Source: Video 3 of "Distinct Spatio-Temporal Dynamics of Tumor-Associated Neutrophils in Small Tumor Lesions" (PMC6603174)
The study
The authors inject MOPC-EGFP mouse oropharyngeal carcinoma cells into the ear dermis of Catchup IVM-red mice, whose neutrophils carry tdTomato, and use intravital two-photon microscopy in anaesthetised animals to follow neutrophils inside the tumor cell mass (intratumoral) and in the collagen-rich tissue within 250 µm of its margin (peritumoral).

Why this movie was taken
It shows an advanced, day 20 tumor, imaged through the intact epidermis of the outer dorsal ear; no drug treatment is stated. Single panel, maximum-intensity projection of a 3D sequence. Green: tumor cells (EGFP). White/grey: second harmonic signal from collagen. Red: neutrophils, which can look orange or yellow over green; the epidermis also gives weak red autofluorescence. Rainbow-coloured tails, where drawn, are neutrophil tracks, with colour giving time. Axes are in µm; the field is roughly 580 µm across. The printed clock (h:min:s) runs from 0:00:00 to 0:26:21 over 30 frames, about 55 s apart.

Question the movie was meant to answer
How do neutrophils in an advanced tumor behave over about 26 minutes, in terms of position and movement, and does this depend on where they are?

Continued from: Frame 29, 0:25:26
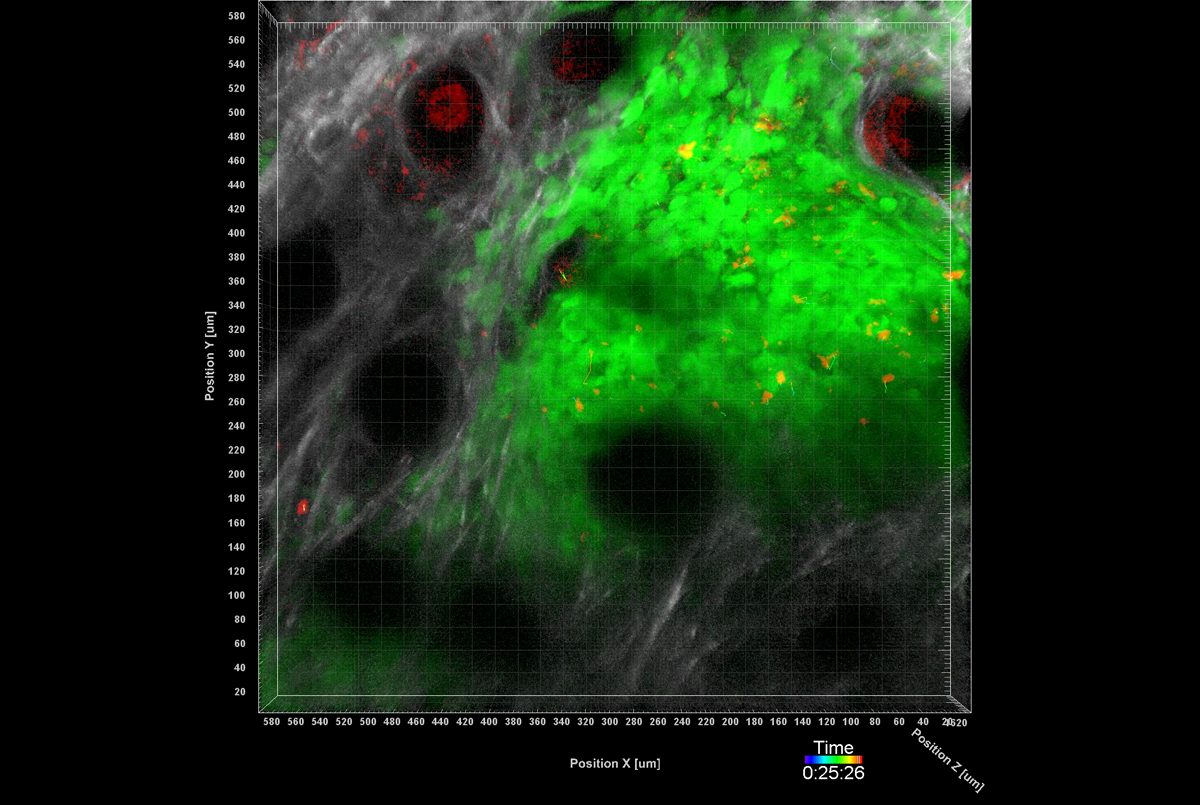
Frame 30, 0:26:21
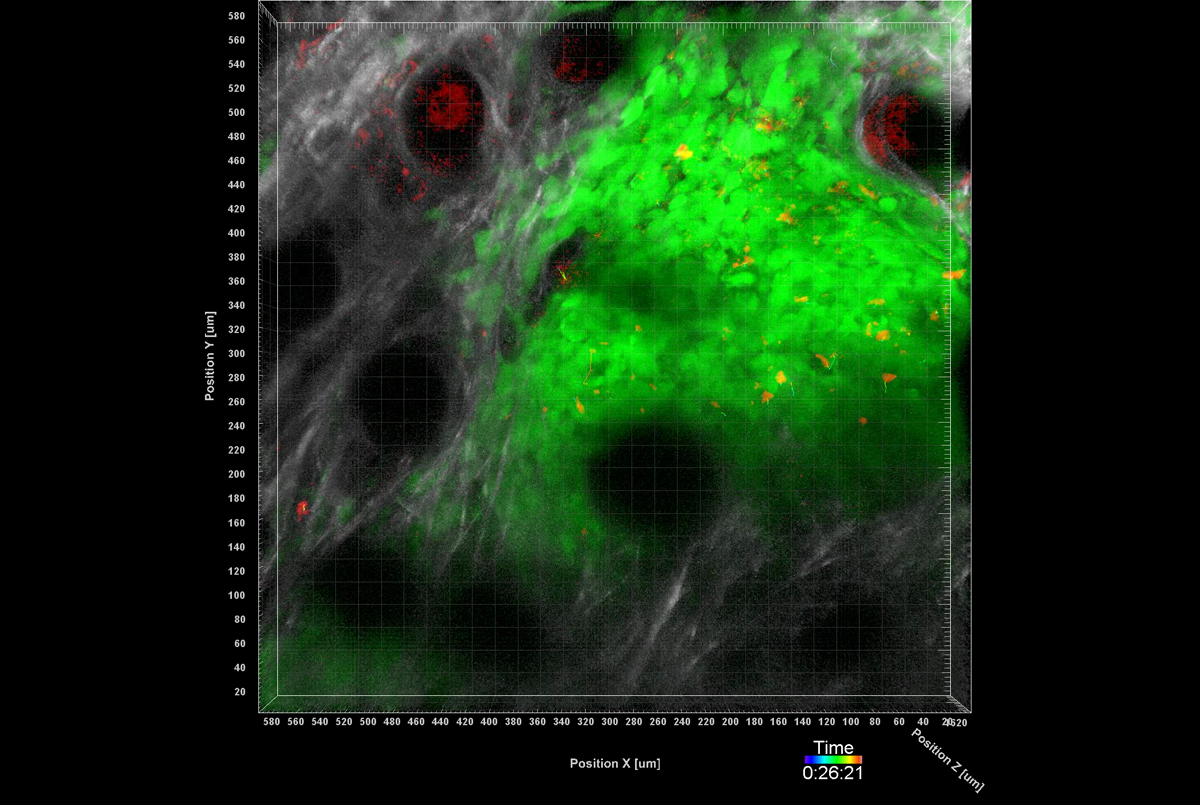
Most intratumoral neutrophils end the recording as they spent it, anchored among the same tumor cells while reshaping. In this last minute, the neutrophil or tight pair with diverging processes loses one branch and becomes a single elongated body, its base still in place. This probably reflects competing actin-driven fronts resolving into one, though part of the body could have left the imaged depth. The fast neutrophil near the collagen flank slows to about 3 µm in this minute and its visible body shrinks, so it is pausing or leaving the imaged depth. The bright upper neutrophil shifts only 2-3 µm, and the collagen neutrophil roughens its outline without traveling.

Over 26 minutes, then, neutrophils in this advanced tumor are mostly confined but not inert. A few crawl 10-15 µm in bursts between pauses, one creeps for many minutes, and one runs 27 µm in under four minutes. No swarm forms. Most of the longer moves head toward the upper tumor, the same sense as the smaller tissue drift there, so a shared cue is possible but these few cells cannot show it. Because some neutrophils do cross the tumor, retention by adhesion or weak guidance seems likelier than crowding alone. With almost no peritumoral neutrophils to follow, the movie supports a strong intratumoral bias in position, but not a location-dependent difference in speed.

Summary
Neutrophils that leave the blood normally crawl by amoeboid movement, guided by chemoattractants and adhesion, at about 8 µm per minute in infected footpad (PMC2645696). In this day 20 carcinoma, roughly 30 clear neutrophils already sit among packed tumor cells at 0:00:00, while very few lie in the collagen. In each 3.6-minute interval, some nine in ten of those that can be followed shift less than 5 µm beyond tissue drift. They are not inert: they extend and retract processes (0:06:22, 0:25:26), probably by actin-driven protrusion that seldom becomes sustained traction. A few break arrest. One beside a follicle moves 11 µm between 0:07:16 and 0:09:05 and later disappears; one at the lower margin moves inward after about 0:15:27; the bright upper cell steps about 12 µm around 0:18:10-0:20:54, then pauses. Near the collagen flank, one runs 27 µm between 0:22:43 and 0:26:21. The tracked collagen neutrophil reshapes but stays put after an early shift of about 9 µm. No swarm develops. Adhesion, weak guidance or crowding could hold the cells, though the fast runner argues against crowding alone.

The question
The movie answers partly. Position is clear: neutrophils lie overwhelmingly inside the tumor outline throughout, although a projection cannot prove each cell's depth. Intratumoral behavior is also fairly clear: most are sessile, reshaping in place, and a small minority move in bursts of about 4-6 µm per minute, or up to about 12 in the fast runner's quickest minute. Whether movement depends on location is not answered here. Only one collagen neutrophil can be followed, and it is as confined as most intratumoral cells. In a companion movie of the study (day 6, CXCR2 inhibitor), several collagen tracks run tens of µm while most intratumoral ones are short, but stage and drug differ. One tumor and one animal cannot be generalized.

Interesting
Arrest is not fixed. The bright upper neutrophil stays for about 17 minutes, steps, and pauses, while the flank cell crosses a lobe with few neutrophils at full crawling speed. Retention may be renewable adhesion, intermittent guidance, or a state acquired after arrival. I am fairly sure of the movements, unsure of the mechanism. Block integrins or chemokine receptors during longer imaging and compare pauses in new and resident cells.

Brief tdTomato bodies appear at one short stretch of the tumor-collagen margin at 0:05:27, 0:11:49 and 0:15:27, each for a single frame. The repeated site suggests a vessel carrying slowed neutrophils, perhaps a supply route. The visits are clear; the vessel is a guess. Label blood and image faster there.

Red signal in follicles and superficial collagen-rich areas rises progressively, and the collagen signal rises by about a quarter along the upper flank, while EGFP in the lower tumor falls by about a fifth and neutrophils there fade. This fits axial drift toward the surface more than recruitment or death, though tissue stress is possible. Confidence is moderate. Inspect the z-stacks, correct depth using collagen landmarks, and repeat with lower laser exposure and a death probe.

